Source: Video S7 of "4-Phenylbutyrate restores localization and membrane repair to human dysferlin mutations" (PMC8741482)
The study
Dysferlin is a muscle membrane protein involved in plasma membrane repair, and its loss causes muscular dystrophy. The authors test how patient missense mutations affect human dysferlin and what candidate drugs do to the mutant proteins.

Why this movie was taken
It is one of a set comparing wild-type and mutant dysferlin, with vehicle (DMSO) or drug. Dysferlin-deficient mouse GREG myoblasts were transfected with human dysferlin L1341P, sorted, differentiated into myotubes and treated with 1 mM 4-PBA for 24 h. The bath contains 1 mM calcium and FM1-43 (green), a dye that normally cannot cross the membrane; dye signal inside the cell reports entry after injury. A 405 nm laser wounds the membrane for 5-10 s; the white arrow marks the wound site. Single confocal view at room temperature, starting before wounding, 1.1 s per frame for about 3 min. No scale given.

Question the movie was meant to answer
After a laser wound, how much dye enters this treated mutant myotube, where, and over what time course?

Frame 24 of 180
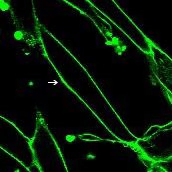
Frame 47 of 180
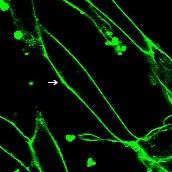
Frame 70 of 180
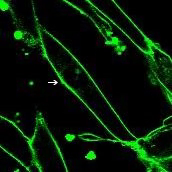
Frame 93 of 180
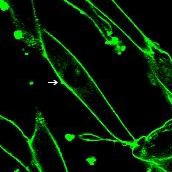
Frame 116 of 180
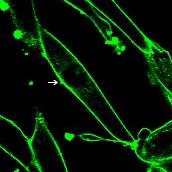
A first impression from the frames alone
Two compact spots load with dye inside the nuclear outline before the surrounding haze is dense, then disappear while the haze keeps rising. Seen: a dim spot appears near the oval's deeper edge by about frames 41-52. It becomes the brightest internal feature by about frame 77. A second spot nearer the oval's centre is clear by frames 82-87 and gone by about frame 98. The stained membranes around the oval keep gaining dye throughout. Ordinary perinuclear ER or Golgi should load and stay loaded, so early strong loading followed by loss is unusual for a membrane dye. Inference: these could be nuclear-envelope invaginations, dye-loaded organelles passing above or below the nucleus, or brief staining of nucleoli after laser damage to the envelope. The wound lies right beside this oval, so envelope damage is plausible.

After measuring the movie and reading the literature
Two dye spots over one nucleus abruptly dim
In one laser-wounded muscle cell, two tiny spots inside the outline of the nucleus brightened faster and faster with dye, then each lost a large part of its signal within about one second, eleven seconds apart, while the rest of the cell kept slowly filling; why is not known.

FM1-43 glows when it enters membranes, so a wounded myotube should slowly light up inside and stay lit. In one nucleus of one treated L1341P myotube, 2 of 2 spots did otherwise. Their identity and the cause are untested: the movie has one optical plane and no organelle marker.

Seen: the wound signal appears at about frame 13. Spot 1, near the far edge of the dark nuclear oval, starts at about frame 40; spot 2, nearer the centre, at about 56-60. Both brighten at an accelerating rate, ahead of the cytoplasm.

The first reader saw them disappear. The trace shows steps. Spot 1 loses 38% between frames 77 and 78, spot 2 72% between frames 87 and 88, about 8 and 11 times ordinary scatter. Spot 2 is then nearly gone. Spot 1 is not gone by frame 98; it declines slowly to about frame 140.

Simple artefacts are unlikely. The spots hardly move while bright, the drops come 11 s apart, the membranes do not dim, and the frames with large whole-image change are elsewhere.

Evidence against a burst must be stated. If a vesicle emptied in place, dye might appear around it. None did: the ring around each spot dimmed and the nucleoplasm did not brighten. The broad residue of spot 2 fits an object out of focus as well as dispersing dye. Dye that leaves a membrane also stops glowing, so this does not settle it.

I infer, at about 48%, a small compartment by the nucleus that loaded dye and lost it suddenly: a mitochondrion losing voltage, a vesicle, or a pocket of envelope. Slipping out of the plane is next, at about 32%. The dark nucleoplasm argues against nucleolar staining or a ruptured envelope; FM1-43 inside hair cells also leaves nuclei unlabelled.

It appears in 0 of 5 sister movies, of which three are fair tests; one, wild type with 4-PBA, was wounded near the nucleus. mmc7, the matched DMSO movie, was not opened. Nothing links the spots to drug or mutation.

The paper plots bulk dye only. Fig. 4A shows frame 90 with a faint uncommented spot; Fig. S8 shows other cells. Ten searches found no report; the nearest paper opened is vacuole rupture in acinar cells. What is left as new is a description of two spots in one cell. A voltage dye in a second colour with fast z-stacks would decide.

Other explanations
1) Organelle, nuclear fold or surface bleb slipping out of the single optical section, about 32%. For: one plane; the drop without gain nearby; the broad dim residue of spot 2; spot 1 widening as it brightens (FWHM 2.9 to 3.9) and narrowing after (3.4). Against: little sideways movement, one-frame step after a smooth ramp, spot 1 stays in place. Not excluded.
2) Nucleolar staining, about 8%. For: rounded spots within the nuclear outline. Against: nucleoplasm stays at 2-5 grey levels; a bound stain would not be expected to lose 72% in 1.1 s.
3) Nuclear-envelope rupture with dye filling the nucleus, about 2%. Against: it never fills.
4) Floating debris above the cell, about 4%. Debris elsewhere is seen to move (supplied frames, not tracked); these hardly do.
5) Compression or display artefact, about 6%. The file is 172 px and compressed, and fine shape cannot be trusted, but the drops are off the frames of large whole-image change. Bleaching would not act in one frame on one spot.

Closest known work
PMC6023832 (opened in part), nearest: endocytic vacuoles in pancreatic acinar cells rupture inside the cell and release content. Same: abrupt loss from single compartments. Differs: cell, giant vacuoles, no laser wound, compartments identified; here identity and rupture are untested.
PMC10601989 (opened in part): FM1-43 in hair cells stains cytoplasm with no label in the nucleus. Same: dark nucleus. Differs: channel entry, no transient spots.
PMC9617480 (not opened, abstract): laser microirradiation ruptures nuclear envelopes in fibroblasts; here the nucleus does not fill.
PMC7565960 (not opened, abstract): dysferlin-containing vesicles in muscle repair; abstract mentions no such spots.
PMC8741482 (source, passages and figures): bulk dye only.
Left as new: only the description of two spots with step-like loss in one wounded myotube.

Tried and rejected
Sideways drift, whole-field focus jump, codec refresh, saturation, synchronous event: each tested and not supported. Local release into surroundings or nucleoplasm: tested, no gain seen; this goes against the rupture reading. First event detector swamped by border-row artefacts in mmc2, mmc3, mmc4 and mmc6; rerun without borders; six leading hits in mmc2, mmc3 and mmc5 viewed and read by eye as moving membranes, blebs or vesicles. Not every hit was viewed (8 to 355 per movie).

